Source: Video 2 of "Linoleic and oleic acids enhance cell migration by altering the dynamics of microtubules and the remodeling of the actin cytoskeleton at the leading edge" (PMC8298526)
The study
The authors add unsaturated fatty acids to monolayers of the human ovarian cancer cell line SKOV-3, scratch the monolayer to make a wound, and examine cell movement, actin and microtubules in cells at the wound edge.

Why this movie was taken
It belongs to a set of three (vehicle control, linoleic acid, oleic acid) used to examine actin structures at the leading edge. From the file order and caption number, this is the linoleic acid movie (16 µM, serum-free medium); no label in the frames confirms it. Cells stably express LifeAct-GFP, which labels actin, shown in grey on black. Live confocal imaging, 60x objective, single panel. The legend says filming began 4-6 h after the scratch (Methods say 2-4 h), one frame every 3.7 s for 5 min; this file has only 50 frames, so its exact time span is uncertain. No clock or scale bar is visible. The wound direction is not marked.

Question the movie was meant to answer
How do the actin-based structures and the cell edge behave over a few minutes in a cell treated with linoleic acid?

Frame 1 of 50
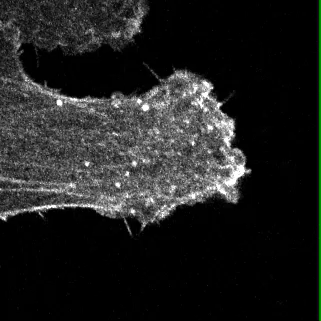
A SKOV-3 cell appears polarised, extending a broad arm into open space that is probably the wound, while a neighbour's edge lies alongside. LifeAct-GFP binds actin filaments but also leaves a diffuse background from free probe, so bright places report concentrated F-actin. In migrating cells generally, Rac-driven Arp2/3 branching pushes out lamellipodia, formin- and Ena/VASP-supported bundles form filopodia, and myosin II pulls on contractile cables anchored at adhesions. The experiment asks how these structures behave over minutes in a cell probably exposed to linoleic acid.

At this moment F-actin is most concentrated at the arm's blunt tip, in a lumpy, discontinuous band rather than a smooth lamellipodial fringe. That suggests ruffling, with membrane folding up in places, although the small rounded lobes there could also be blebs. A few thin, straight filopodia project from the tip and flanks. Behind the front, actin cables line the concave sides, as expected of edges under tension between anchored points, and a few stress fibres run lengthwise near one flank. Bright puncta in the cell body could be endocytic actin patches, adhesion-linked actin or vesicles. One frame cannot show whether the front is advancing, stalled or retracting.

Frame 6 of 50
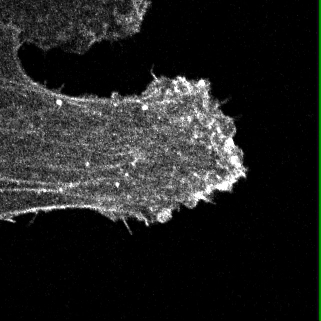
The front is redistributing its actin assembly rather than advancing: the arm's outermost point ends about where it began, while protrusions beside it come and go. The two lobes at the tip are absorbed first, as F-actin gathers into a more continuous band around the leading corner. Actin-rich bumps then appear along the adjoining flank, which moves slightly outward, while the opposite shoulder draws back a little and its actin breaks into loops. Such rapid switching probably reflects local Arp2/3-driven assembly competing with retrograde flow and weak adhesion. The loops favour ruffling membrane, though blebs being reabsorbed remain possible for the rounded lobes.

The shoulder filopodium stays extended for most of the interval, then shortens and bends, while a flank filopodium persists. Contractile cables on the concave sides hold their shape, so remodelling is concentrated at the front. Several bright puncta barely move, which argues against freely travelling vesicles. Without the control, none of this can be attributed to linoleic acid.

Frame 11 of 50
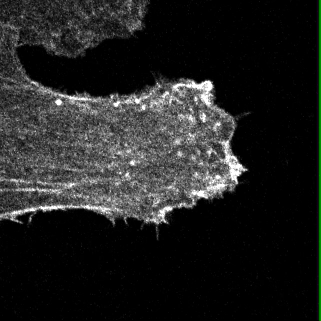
The front is still trading protrusion for withdrawal without net advance. Its outermost point holds while the edge beside it caves into a concavity, leaving a sharper corner lined by a narrower F-actin band. On the adjoining flank, F-actin first spreads inward as a broad patch, then thins. This is probably a ruffle folding back and disassembling as retrograde flow, cofilin severing and weak adhesion outpace new assembly. The mesh behind the front also breaks into separate patches.

At the opposite shoulder, actin loops condense into a more continuous rim. Between the shoulder and tip, a rounded lobe keeps a thin actin rim around a dim interior, so it could be a thin sheet or a bleb. The rounded flank lobe is absorbed, and a filopodium then grows nearby as its older neighbour shortens; another lengthens at the front.

Some puncta persist, but two deeper in the arm fade without travelling, consistent with local actin turnover or loss of focus. The concave-side cables remain stable.

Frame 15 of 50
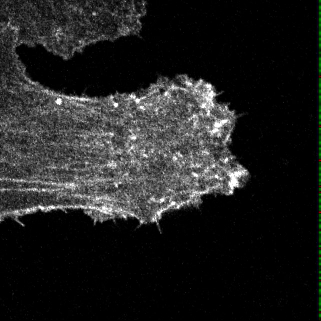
The cell is now pushing new membrane past its older actin edges, still with little net advance at the tip. On the concave flank below the front, a small ragged protrusion grows outside the contractile cable, which stays behind it as an internal bundle. A tensed cable therefore does not prevent protrusion here. At the opposite shoulder, a diffuse F-actin fringe spreads beyond the rim while that rim fades to an inner arc, probably because new branched assembly outruns the older network as it disassembles. A short filopodium also appears there.

The pointed corner broadens into a slightly advanced lobe with dense F-actin behind its faint margin. In the neighbouring lobe, a bright patch builds inside while the rim thins and turns irregular; this favours a ruffling sheet, though cortex reassembly in a bleb remains possible.

Fine lengthwise fibres become clearer in the arm. They may be bundling under myosin tension, but a small focus shift toward the substrate could also reveal them.

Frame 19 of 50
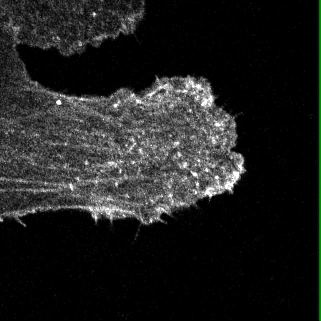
The front is filling in its notches, so growth is shared along the edge rather than led by the pointed corner. The corner itself draws back slightly and widens toward the neighbouring lobe, which pushes outward until only a narrow cleft separates them. As this lobe advances, its inner F-actin patch fades to scattered puncta and diffuse F-actin reaches the margin. That further favours a spreading sheet over a bleb, with the ruffle probably disassembling and its subunits becoming available for new assembly.

The corner's dense F-actin stretches into a band along its outer and lower edge. Behind the opposite shoulder, the old arc condenses into a short, straight bundle, probably through myosin-driven compaction. A small dark hole beside it flattens, and could be a macropinosome or a gap under a ruffle. Nearby, a rounded protrusion swells steadily just outside the contractile cable, as happened on the other flank.

Filopodia turn over faster: one appears on the lower flank and soon fades, while another bends toward the edge.

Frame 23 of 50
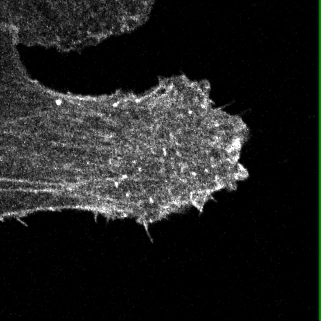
The front is now gaining ground, and its leading site has moved. The notch beside the corner fills first, briefly making one smooth edge. The neighbouring lobe then pushes out level with the corner, which narrows to an actin-rich point as its dense band breaks up. A bright F-actin patch builds at the junction, where the edge dents again, suggesting membrane ruffling back there while assembly drives the lobe forward.

On the lower flank, a short spike widens into a triangular protrusion with a bright rim, probably as branched actin fills in around its bundle. A longer filopodium nearby extends and swings from one side to the other, so its shaft is probably not anchored.

The swelling outside the opposite cable collapses to small spikes, so protrusion there was short-lived. Beside the shoulder bundle, the dark hole reopens without moving inward, which favours a gap in the actin over a macropinosome. The neighbour's edge also advances into open space.

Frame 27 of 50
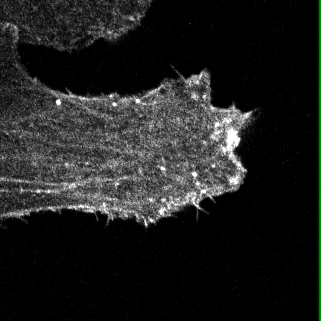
The front is putting its actin into ruffling, and protrusion there is narrowing to a point. The leading lobe extends a spike slightly beyond its earlier limit but loses the flank below it, so the edge caves in between spike and corner and the last interval's gain is not held across the front. F-actin keeps building in that concavity into the brightest patch at the front. A faint haze outside it suggests membrane lifted out of focus, supporting a ruffle folding up rather than a productive lamellipodium. The old corner meanwhile rounds into a broader lobe with a continuous rim.

On the lower flank, the triangular protrusion collapses, passing through a small actin loop and leaving fine spikes. Its bundles thus outlast the web between them, probably because crosslinked filaments disassemble more slowly than branched ones. The long filopodium shortens nearly to its base.

The shoulder extends upward into a peak beside a newly grown filopodium, while the cables stay put. Many puncta within the arm fade, through turnover or a small focus shift.

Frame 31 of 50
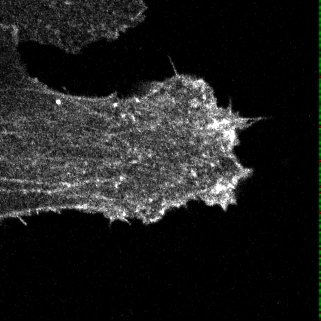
The front is splitting its growth among three sites, while the edge between spike and corner stays caved in. The leading spike first broadens, then shows two actin bundles that converge into one longer, thinner tip, probably as crosslinkers such as fascin zip them together. The bright patch at its base breaks into streaks reaching back from the spike, so the ruffle's actin is probably being reorganised or drawn rearward.

The rounded corner pulls out to a point, and a ragged sheet spreads from its lower side. This sheet takes in the fine flank spikes and briefly leaves the old edge behind as a straight internal bundle, with dense F-actin building at its forward end.

At the shoulder, the peak widens into a rounded lobe. A hazy, probably raised protrusion appears behind it, just outside the short bundle that marks the older rim. That bundle dims a little beside the haze but keeps its line and position, so new membrane is probably growing past a persisting edge structure rather than replacing it.

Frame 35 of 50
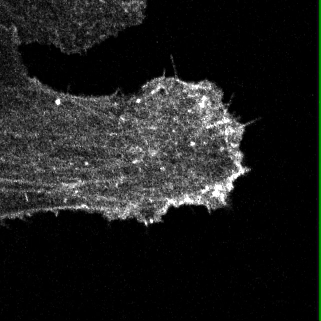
The front is turning from separate points into a broader, more even edge: the concavity fills while the spike beside it shortens. A rounded sheet grows out from below the spike's base until the edge runs almost continuously to the corner, whose point barely moves. The spike's two bundles merge into one thin filopodium, but its root remains as a straight bundle inside the advancing sheet. Branched assembly has therefore probably surrounded a fascin-type bundle, as in a microspike, while the bright patch disperses and may supply actin for regrowth.

The ragged sheet below the corner spreads briefly, then draws back as its F-actin condenses into streaks and a dense marginal band. This suggests that the sheet folded or was compacted by retrograde flow.

At the shoulder, the hazy protrusion sharpens into a sheet outside the short bundle, so raised membrane probably settled toward the substrate. The adjoining lobe also advances, leaving F-actin patches behind its fainter margin. Gains thus occur at several sites, without a farther-reaching tip.

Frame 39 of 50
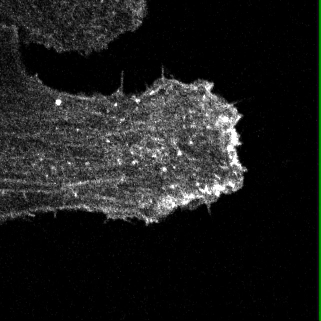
The front has turned its newly evened edge into a compact, actin-rich margin, again without net advance. The forward sheet first becomes smooth and rounded, absorbing the spike, then draws back slightly as scattered F-actin patches merge into a dense, faintly concave band with small points. Retrograde flow and ruffle folding probably now outpace assembly. A straight bundle briefly runs parallel to the edge inside the sheet, then disappears along with the spike's root. It could be a filopodium folded back into the sheet or a short-lived remnant of an older edge; either way, embedded bundles are less durable here than the flank spikes suggested.

Below the corner, the ragged sheet withdraws while the notch farther back fills with new, dimmer membrane outside the dense actin, which stays behind as an internal band. The corner's point shortens as a rounded lobe grows beneath it.

At the shoulder, the sheet that grew outside the short bundle withdraws about halfway back to it, while the bundle keeps its place. The bundle is therefore acting as a fixed boundary, perhaps anchored at adhesions, rather than as an arc flowing inward. The shoulder's long filopodium shortens while another extends from the concave side. A lengthwise fibre in the arm becomes clearer, through bundling or a focus shift.

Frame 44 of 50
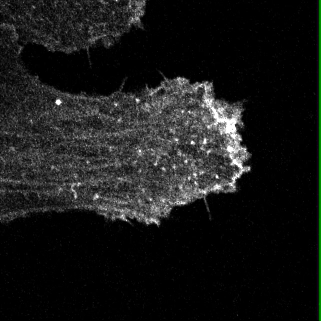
The front has resumed pushing membrane out from its compact margin, so the inward drift I inferred last time was brief. A fainter, ragged sheet spreads beyond the dense F-actin on the shoulder side, first rounded, then pointed. The old margin becomes an oblique internal band reaching from shoulder to corner, its shoulder end behind the former edge. Fresh branched assembly is probably extending the sheet while retrograde flow or ruffle folding compacts older filaments behind it.

The lobe below the corner spreads briefly, then collapses to a thin, concave actin rim, while the corner becomes a spike that only regains its earlier limit. Along the lower flank, dense F-actin thins and the edge withdraws. The filopodium there looks longer partly because its base recedes, but its tip also extends a little.

Farther back, the cable on that flank loses about 40% of its LifeAct signal in these five frames while the nearby cytoplasm loses about 16%, yet the concave edge keeps its curve. Bleaching alone should dim both alike, so the cable is either losing F-actin or leaving the focal plane. A lengthwise fibre fades with it, while a short actin streak lengthens into a hook, perhaps a dorsal protrusion; together these fit a focal plane drifting upward. The neighbour grows a filopodium into the gap.

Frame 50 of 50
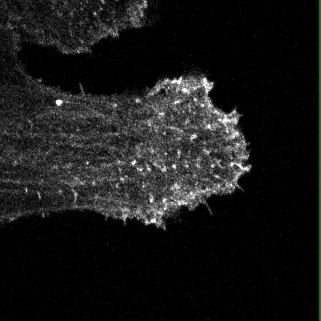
The front is dismantling its dense actin band while keeping its reach. The band between shoulder and corner first broadens, then thins and breaks into patches within a rounded margin, as cofilin-assisted disassembly probably outpaces new branching. The sheet on its shoulder side draws back, leaving a smooth concave edge anchored at two actin-rich points, as expected under tension, while the corner spike barely moves.

Protrusion shifts to the lower flank. A lobe below the corner and a small triangle around the filopodium's base push out, and the notch between them fills. The filopodium shortens partly because this new edge rises around its base. A second filopodium appears briefly beside it, and another grows near the corner.

The shoulder widens into a plateau edged by haze, probably raised membrane. Its filopodium and the neighbour's disappear, while one emerges farther back. In the arm, the hook straightens and similar streaks appear, favouring small dorsal protrusions. Overall, the front remodels vigorously for little net advance; linoleic acid's contribution needs the control.

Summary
The cell's front works as a competition: probably Arp2/3-branched assembly pushes sheets out, bundled filaments form filopodia, and retrograde flow, ruffling and disassembly remove the gains. Times assume 3.7 s per frame and could be longer. At the start, LifeAct-GFP shows F-actin concentrated in a lumpy band at the arm's tip, with cables along its concave sides. By frame 15 (about 50 s), new membrane has grown outside older actin edges on both flanks. By frame 27 (about 95 s), F-actin has massed behind a caved-in front edge beside a spike, which then reaches past every earlier limit but retracts by frame 36 (130 s). By frame 35 (about 125 s), a sheet has filled that concavity and surrounded the spike's root. The front then compacted, pushed out again around frame 44 (160 s), and by frame 50 (180 s) had dispersed its dense band. Apart from the spike, the arm's farthest reach barely changed, but the front half gained about 7% in area as the edge between shoulder and corner filled. The concave contours held, although their cables finished dimmer.

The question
The movie answers the descriptive question. The cell edge alternates between protrusion and withdrawal within tens of seconds, and its active site shifts between tip, shoulder and flanks. Sheets, ruffles and filopodia exchange places (frames 15, 27, 35), while the flank contours behind them stay steady. The companion movies give a comparison. The vehicle-control cell has a smooth, thin actin rim, few filopodia and thick stress fibres, some running up to the front; its edge moves about a third as much over five frames, and its front area does not grow (about -2%). The oleic acid cell is ruffled and filopodial like this one, moves its edge more, and gains about a third in front area. This agrees with fatty acids loosening a quiet, stress-fibre-rich edge into an active one, but with one cell per condition and no scale bars it cannot establish that linoleic acid is the cause. The legend, not the frames, gives the treatment. Three minutes is too short to judge migration.

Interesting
First, the flank cables and nearby stress fibres lose 55-65% of their signal between the first and last frames, mostly after frame 31, while the cell's outline holds. The cytoplasm beside them loses about 37%, and the front interior and the neighbour 25-30%, so uniform bleaching cannot explain it all. Tension may persist with less F-actin, or adhesions may hold the shape, but basal fibres leaving focus fit as well. My confidence is low. LifeAct also competes with cofilin and myosin for F-actin (PMC7717565), so its signal is not a pure filament count. Z-stacks, laser ablation of the cable and labelled myosin II would test it.

Second, new membrane grows outside a bundle at the shoulder that keeps its place from about frame 18 to the end, while sheets outside it spread and withdraw more than once (frames 19, 35, 42). This looks like a fixed boundary, not an arc moving inward. In other cells, new adhesions set where the fast-flowing lamellipodium meets the slower lamellum, and the lamellipodium may ruffle, withdraw and regrow in front of it (PMC2535565). I am confident of the arrangement, not of adhesions as its cause. Labelled paxillin and myosin II would test it.

Third, short actin streaks appear inside the arm near the lower flank late on (a first from about frame 32, several by frame 50). They may be dorsal filopodia or small ruffles, or internal bundles. They emerge as the basal fibres fade, so a rising focal plane may reveal rather than create them. My confidence is moderate to low. Z-stacks with a membrane marker would distinguish these, and treated and control cells could then be compared.

